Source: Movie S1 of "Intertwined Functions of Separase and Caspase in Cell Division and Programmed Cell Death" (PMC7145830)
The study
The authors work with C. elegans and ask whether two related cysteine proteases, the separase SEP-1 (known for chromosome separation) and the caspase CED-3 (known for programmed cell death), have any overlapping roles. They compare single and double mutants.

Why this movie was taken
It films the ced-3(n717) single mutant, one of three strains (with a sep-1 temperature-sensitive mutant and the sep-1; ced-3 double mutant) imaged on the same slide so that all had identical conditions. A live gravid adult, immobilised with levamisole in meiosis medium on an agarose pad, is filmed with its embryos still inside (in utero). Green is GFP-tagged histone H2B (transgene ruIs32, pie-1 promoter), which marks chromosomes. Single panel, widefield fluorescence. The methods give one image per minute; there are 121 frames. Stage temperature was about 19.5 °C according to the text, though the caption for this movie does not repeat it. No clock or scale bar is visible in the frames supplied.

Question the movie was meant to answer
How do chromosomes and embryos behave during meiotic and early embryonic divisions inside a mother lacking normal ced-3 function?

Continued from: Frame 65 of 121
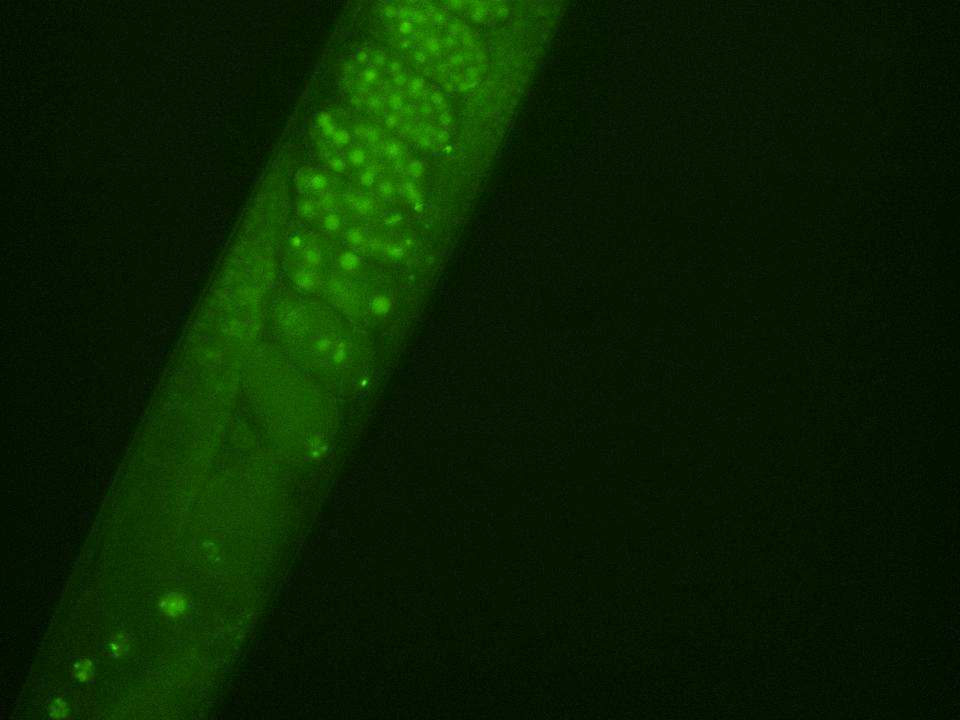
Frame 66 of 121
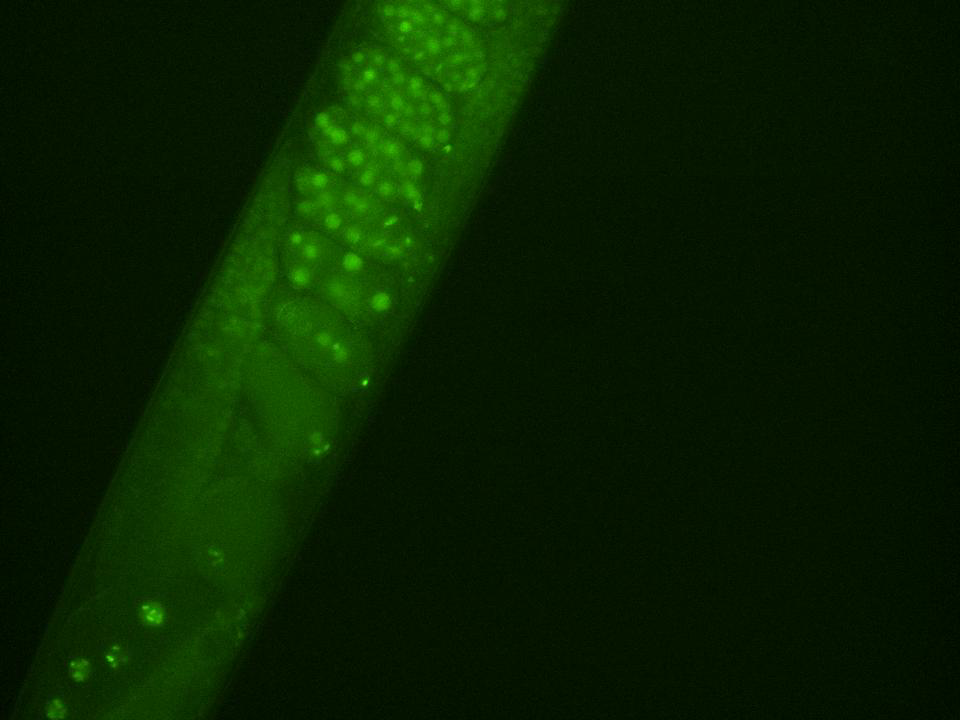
The maturing oocyte appears to be starting ovulation. Its chromosomes, scattered a minute ago, draw into a tighter group, probably as the meiosis I spindle assembles. The next nucleus is displaced sharply back along the gonad, away from the spermatheca, widening the gap between them. Sheath contraction and oocyte rounding probably drive this rearrangement, but uterine entry is not yet visible. The displaced oocyte keeps a discrete nucleus with clear chromosome clumps, so it has moved without maturing.

In the meiotic embryo, one dimmer, rounder chromatin body now stands apart from brighter compact dots at the cortex. This could be maternal chromatin decondensing beside polar bodies after anaphase II, although focus or spindle rotation could also explain it, and no sperm pronucleus is evident.

AB's two chromosome sets remain separate, while P1 stays broad, faint and granular with no plate, so P1 still lags. A narrow plate in an older embryo persists without splitting; one minute is too short to call that a delay.

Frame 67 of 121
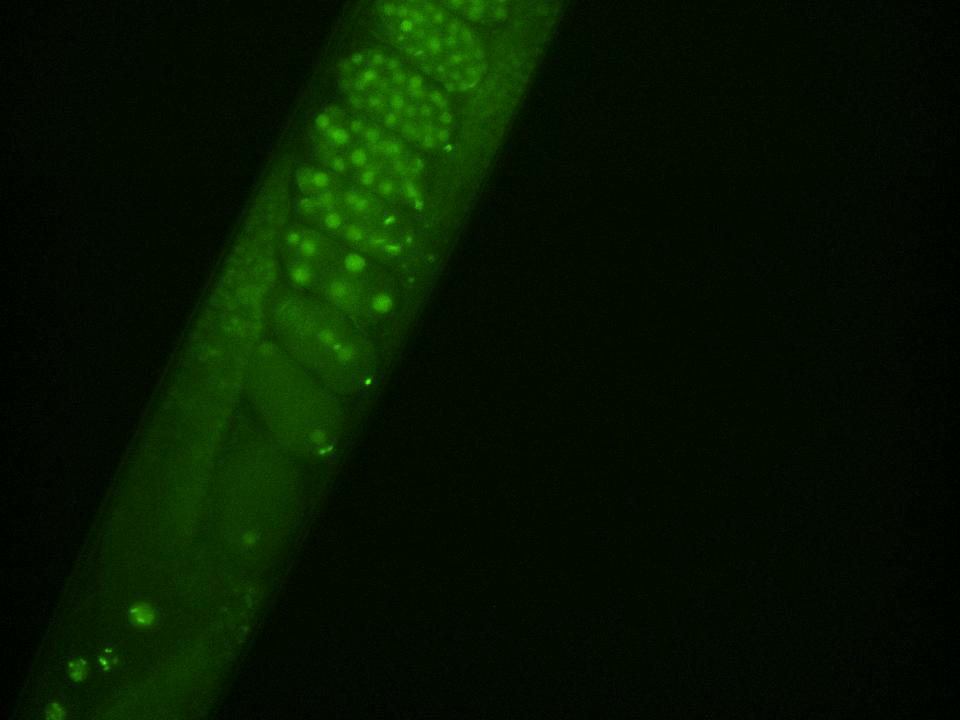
The maturing oocyte is now being ovulated. Within this minute its body extends up to the youngest embryo, and its chromosomes move the same way, away from the next oocyte. The scattered bivalents become one compact, soft spot near the trailing end, consistent with gathering on a meiosis I spindle, although defocus could merge them. Sheath contraction and spermathecal opening probably drive the move; fertilisation cannot be seen. The next oocyte keeps an intact nucleus.

The meiotic embryo now looks to have left meiosis. Its dim, round maternal chromatin is distinct from the bright polar bodies at the cortex, and a faint body becomes clearer at the opposite end, probably the sperm pronucleus. This strengthens the earlier reading of completed meiosis II without normal CED-3.

AB's two chromatin masses stay apart and diffuse, consistent with telophase. A small bright dot lies between them. Only one polar body has remained at the anterior edge since AB split, so the dot is probably the other one, shifted to AB's furrow; lagging chromatin is less likely. P1 still shows no plate, and the plate in the older embryo remains unsplit.

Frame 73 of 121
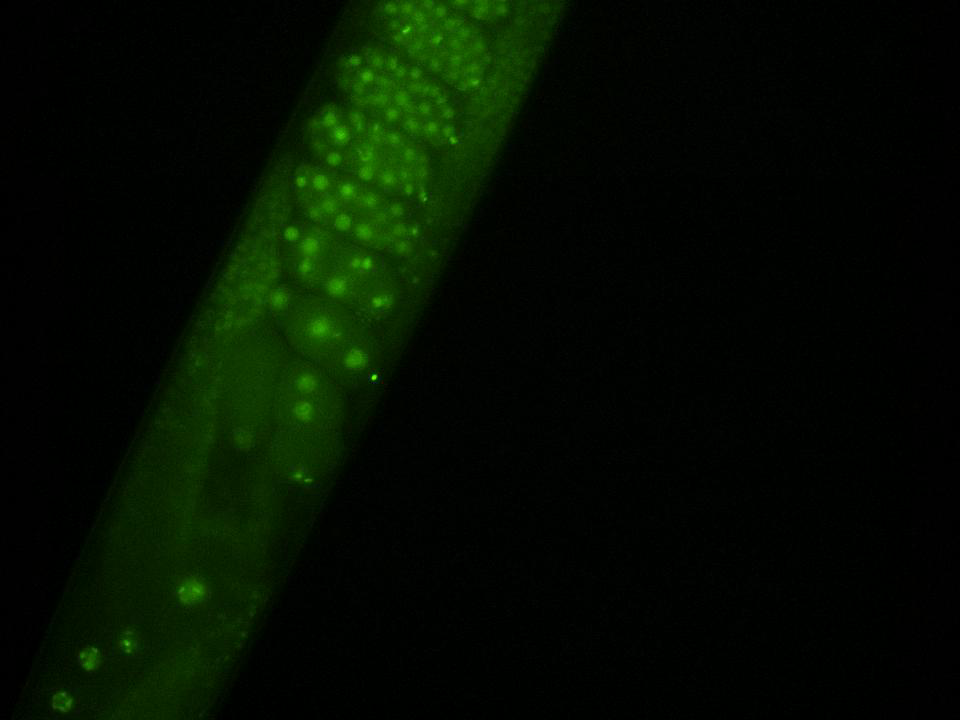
The one-cell embryo's pronuclei grow, brighten and then meet without normal CED-3, showing that the earlier faint bodies were true pronuclei and confirming meiotic exit. The maternal pronucleus first creeps from the polar bodies, then crosses most of the remaining distance in the last minute, again suggesting capture by sperm-aster microtubules and dynein transport.

The newly ovulated embryo is held as a smooth oval for about five minutes, then squeezed into the uterus at frames 72–73, leaving a dark space behind, probably the emptied spermatheca. Its single chromatin cluster stays at the trailing end. The next oocyte advances with its nucleus intact.

AB's daughter nuclei re-form, and another nucleus appears at the far end, probably P2; P1's split and EMS are not clearly resolved. The extra dot persists beside an AB daughter without joining it, favouring a polar body over lagging chromatin; whether it lies inside that cell or on its surface cannot be told.

In the next older embryo, two nuclei coarsen, then become close bright pairs, probably AB descendants entering anaphase nearly together. Beyond it, bar-like chromosomes give way to rounded nuclei, arguing against a lasting mitotic stall there.

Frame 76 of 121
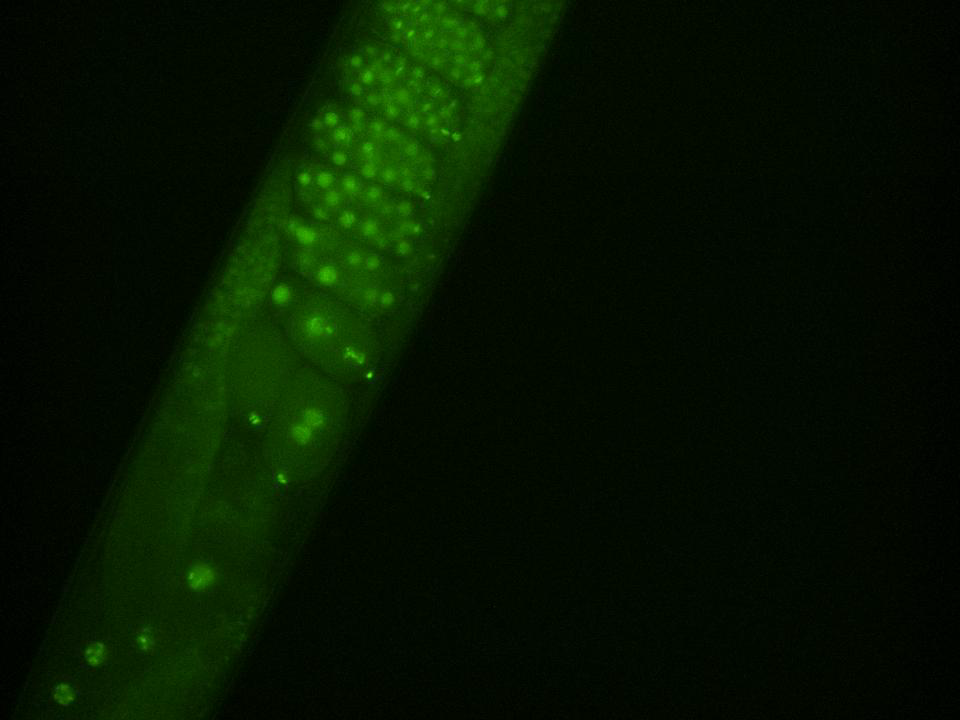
The newly ovulated embryo shows its meiosis I chromosomes in side view. The soft chromatin spot sharpens into clumps at the trailing cortex, then into two short parallel bars that persist for two frames with no gap opening between them. This best fits a metaphase I plate, whose paired homologs lie side by side before separase cuts arm cohesin; an anaphase I just starting would be expected to widen within a minute.

In the one-cell embryo, the touching pronuclei move from the half opposite the polar bodies toward the centre while their shared axis tilts. This is centration, probably by dynein pulling on the sperm asters. Chromatin is not yet strongly condensed.

In the probable four-cell embryo, the AB daughter nearest the polar bodies goes from lumpy prophase chromatin to a ragged bar, consistent with prometaphase or early metaphase. Its probable sister coarsens slightly behind, the extra dot still beside it, while the far-end nucleus stays round. In the next older embryo, the close pairs separate and round up, supporting completed anaphase. The leading oocyte advances with its nucleus intact. Nothing visibly stalls without normal CED-3.

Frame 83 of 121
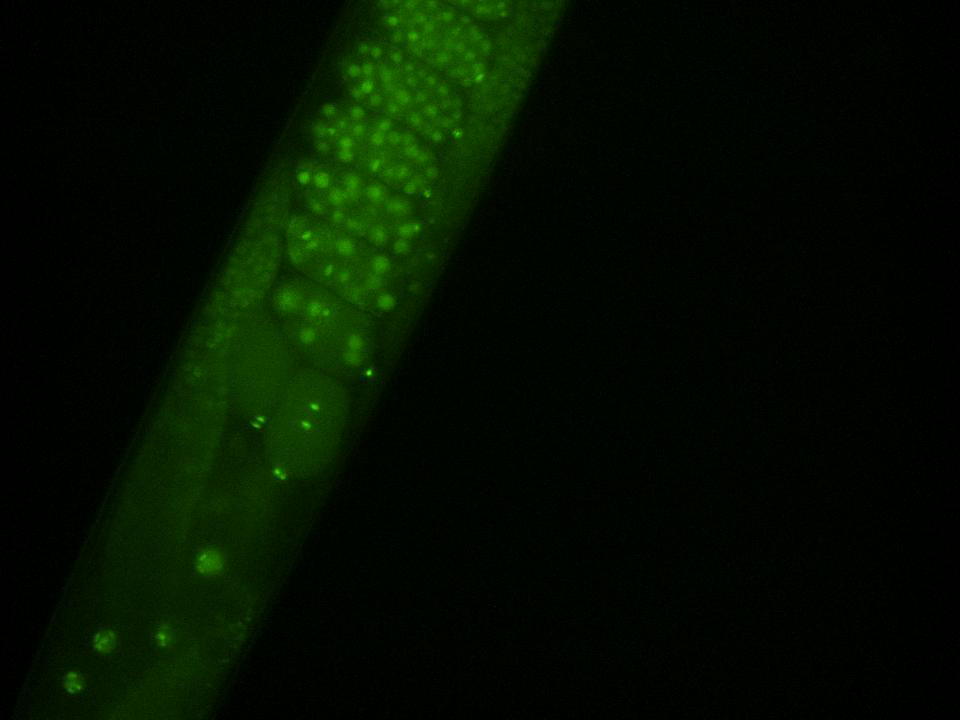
Separase-dependent splits now occur side by side in meiosis and mitosis without visible delay from loss of normal CED-3. In the newly ovulated embryo, the chromosomes stay a compact cortical cluster until about frame 82, then become two parallel sets with a clear gap. This is probably anaphase I, about ten minutes after the embryo left the spermatheca.

In the one-cell embryo, the centred pronuclei condense, lose their outlines as envelopes presumably break down, and form a single plate that splits along the long axis at frame 82.

In the four-cell embryo, both AB daughters align and separate almost together, across the long axis, and their nuclei re-form. The extra dot neither splits nor joins them, further supporting a polar body. The far-end nucleus, in P2's position, spreads and loses about half its peak signal from frame 80 to 83 while AB nuclei change little, suggesting that its envelope is breaking down.

In the next older embryo, two cells separate at about frames 81 and 83. Its EMS divided near frame 59, so these are probably the EMS daughters, MS and E. The leading oocyte's nucleus remains intact.

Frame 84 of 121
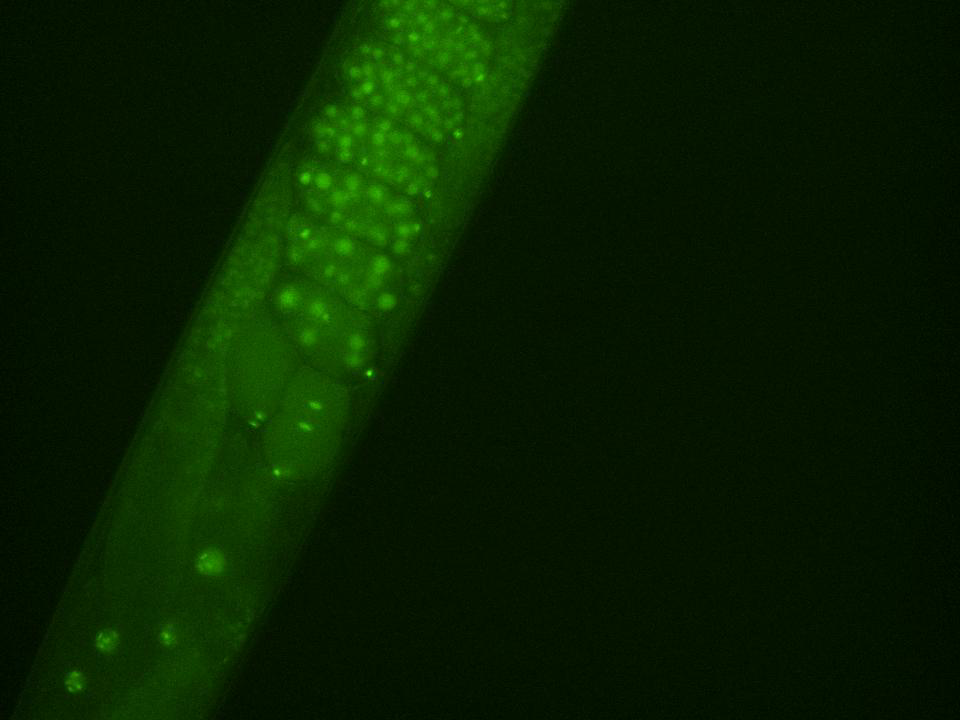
Both separase-dependent divisions move on from the initial split to further separation. In the newly ovulated embryo, the two cortical chromosome sets now sit visibly farther apart with a wider gap, which supports anaphase I. The outer set should become the first polar body, but no extrusion is resolved. In the one-cell embryo, the sets move only slightly farther apart along the long axis and stay compact and bar-like, as in later anaphase, probably pulled poleward by cortical dynein acting on astral microtubules. No furrow is visible. Neither pair shows a chromatin bridge at this resolution without normal CED-3.

In the next embryo, AB descendants keep rounded, decondensed nuclei. Its far-end nucleus, which had spread out, is tighter again; condensing prometaphase chromosomes would do this after free H2B disperses, though focus may contribute. Beyond it, chromatin of the first EMS daughter to divide rounds up and dims, consistent with telophase, while a set from the second remains compact, preserving their offset. The leading oocyte has not matured.

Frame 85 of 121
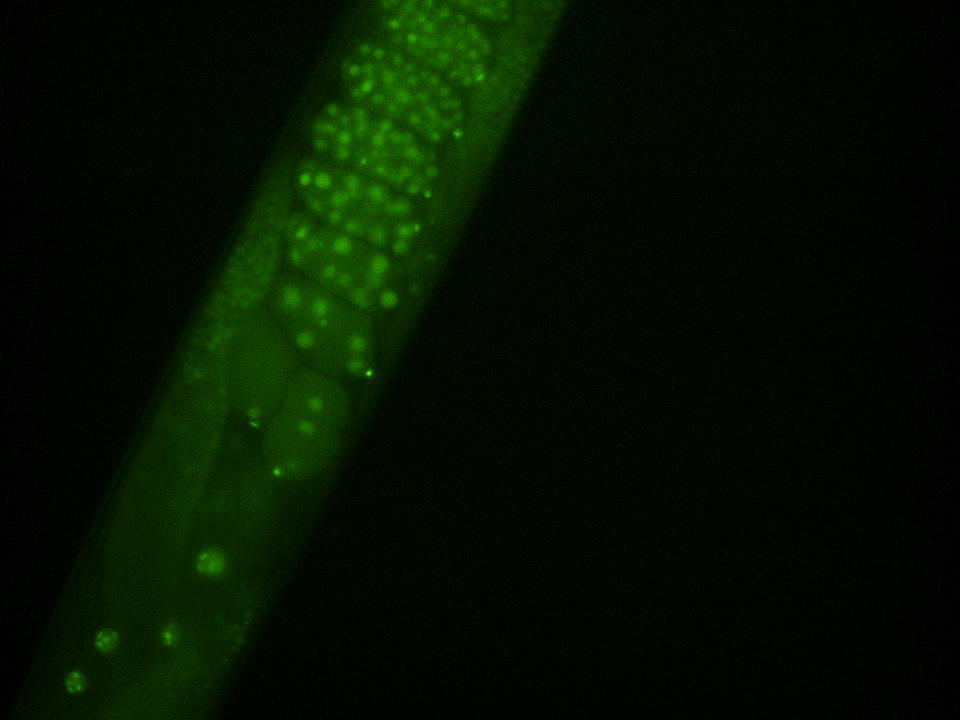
The one-cell embryo is passing from anaphase into telophase. Its two chromosome sets turn from tight bars into rounder, dimmer bodies while still moving apart by about a tenth in this minute, so decondensation and probably envelope re-formation begin while the spindle is still elongating. As CDK1 activity falls, this should follow within a minute or two of separation, and no chromatin bridge is resolved. No furrow is visible yet.

In the newly ovulated embryo, the outer meiosis I set stays a thin bright bar, while the inner set becomes rounder and fainter. The inner set may have tilted or left focus; it should not form a nucleus before meiosis II, and polar-body extrusion remains unresolved.

In the oldest of these three neighbouring lineages, the set from the later-dividing EMS daughter that was still compact broadens and dims, so it reaches telophase behind its sister's descendants. In the embryo between them, the far-end nucleus dims while AB nuclei hold steady. P2 mitosis remains the likelier reading, but one frame cannot separate it from focus drift. The leading oocyte stays immature, its nucleus intact.

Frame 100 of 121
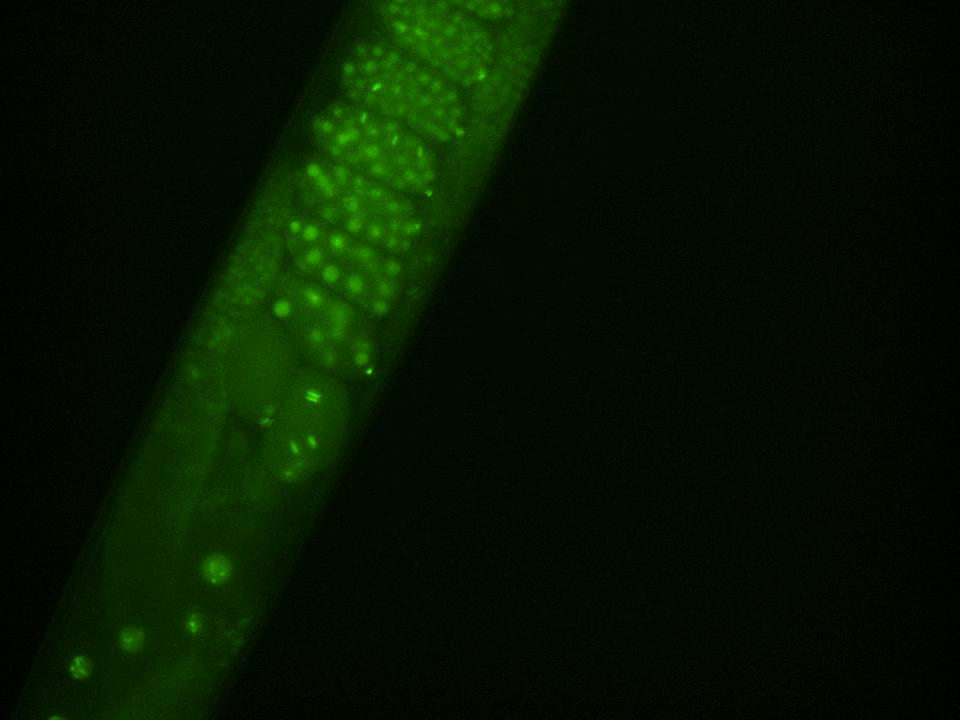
The two-cell embryo runs a full cell cycle without normal CED-3. About 17 minutes after the first division began to split, AB separates, and P1 follows one minute later. Their nuclei enlarge, probably through H2B import and replication, then condense. AB forms a plate while P1 is still clumped. AB's sets are now well apart across the long axis, while P1's are newly parted along it, the normal perpendicular arrangement. P1's spindle rotation itself cannot be seen.

In the next embryo, the far-end nucleus tightens to a compact spot at frames 86–88 and returns as a small round nucleus, so it probably went through mitosis as P2, about eight minutes after the AB daughters; EMS is not resolved. The AB descendant beside the polar bodies then condenses, aligns, splits and rounds up within about seven minutes. Thin bars in older embryos suggest grouped mitoses.

The meiotic embryo keeps small cortical chromatin bodies and forms no large pronucleus, consistent with meiosis II. Two bars at frame 98, about 15 minutes after anaphase I, could be anaphase II, but the first polar body confuses this. Oocytes advance in file, and the leading nucleus remains intact 33 minutes after the last ovulation, within this animal's earlier spacing.

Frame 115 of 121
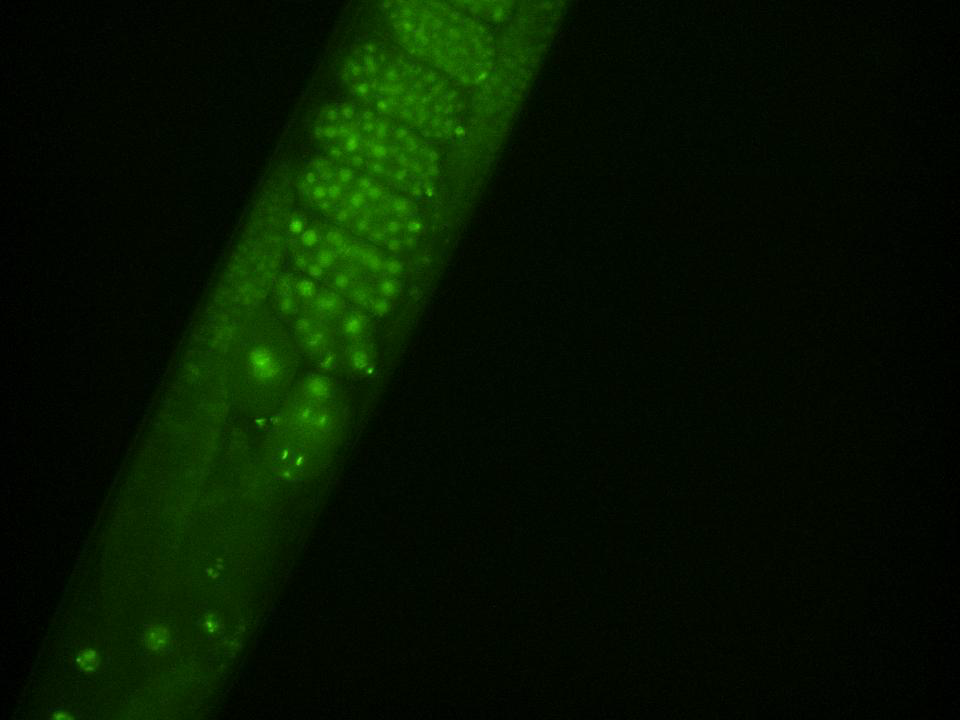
The youngest embryo leaves meiosis and brings its pronuclei together within about ten minutes. Compact bodies, probably polar bodies, sharpen at its cortex while a faint, round maternal pronucleus appears just inside by frame 107. It moves inward by 110, lies against a second nucleus by about 112, then shares one central, bright mass. Anaphase II is unresolved, but this outcome argues that it succeeded without normal CED-3.

The dividing neighbour becomes a four-cell embryo. As AB cleaves, one of its two anterior polar bodies leaves the edge, and by frame 102 a bright dot lies beside the AB daughters; it later sits at their surface, joining neither nucleus. Both AB daughters form plates by 113 and separate across the long axis by 115, about 16 minutes after AB did, while a P1-side nucleus stays round, preserving the lineage delay. In the next older embryo, a far-end nucleus condenses and splits by 110; P2 itself probably divided about 22 minutes earlier, so this is probably a daughter of EMS or P2. Bars near the polar body then suggest another AB round.

The leading oocyte finally matures between 110 and 113: its round nucleus gives way to scattered chromosomes that draw into a tighter group, while the next oocyte stays intact. Ovulation has not yet occurred.

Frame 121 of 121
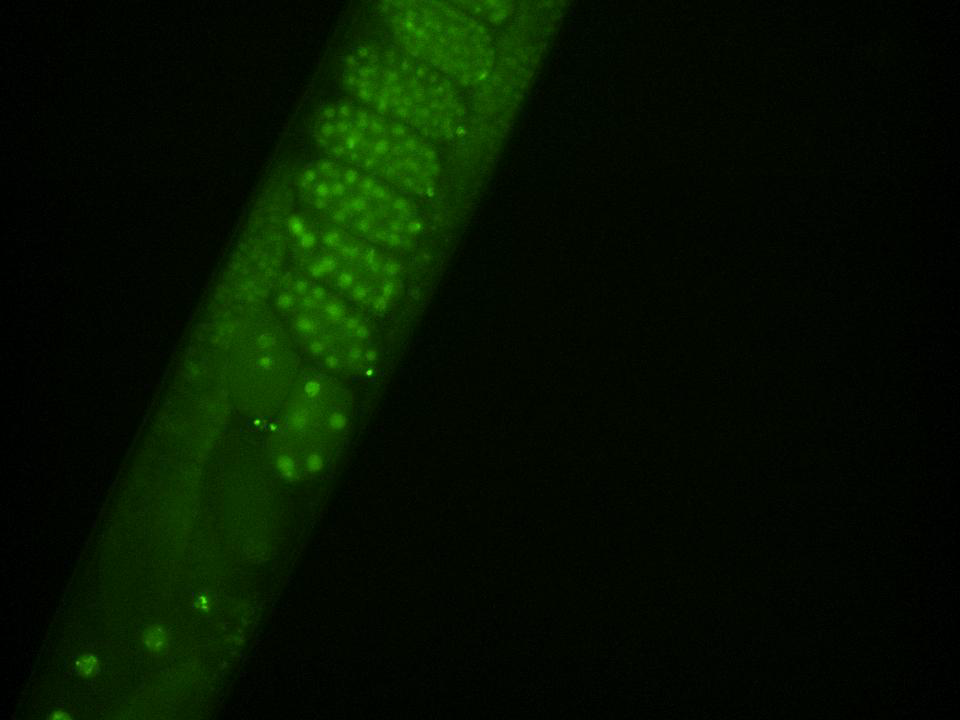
The youngest embryo completes its first mitotic chromosome separation, and the matured oocyte ovulates, without visible failure in this ced-3 mutant. The zygote's joined pronuclei become ragged condensed chromatin by frame 116, gather into a compact group by 118, split by 120 and become rounder bodies by 121, probably entering telophase. Separase presumably releases the sisters; this clean split further supports successful meiotic exit.

Between 116 and 118 the oocyte moves beside the dividing embryos, and by 119 it is a smooth enclosed oval, probably inside the spermatheca, its chromosomes fading to a blurred trailing spot, probably from defocus. The next oocyte's chromatin recoils, then advances again by 121, fitting sheath contraction and relaxation. This ovulation follows the previous one by about 50 minutes.

In the next embryo, AB-side sets decondense into four nuclei while a P1-side nucleus condenses; its place at the end opposite the polar bodies suggests P2, though EMS is not excluded. Beyond it, several cells split nearly together by 119, then form round nuclei. Thus AB-first timing and lineage synchrony persist, although subtle defects would escape this view.

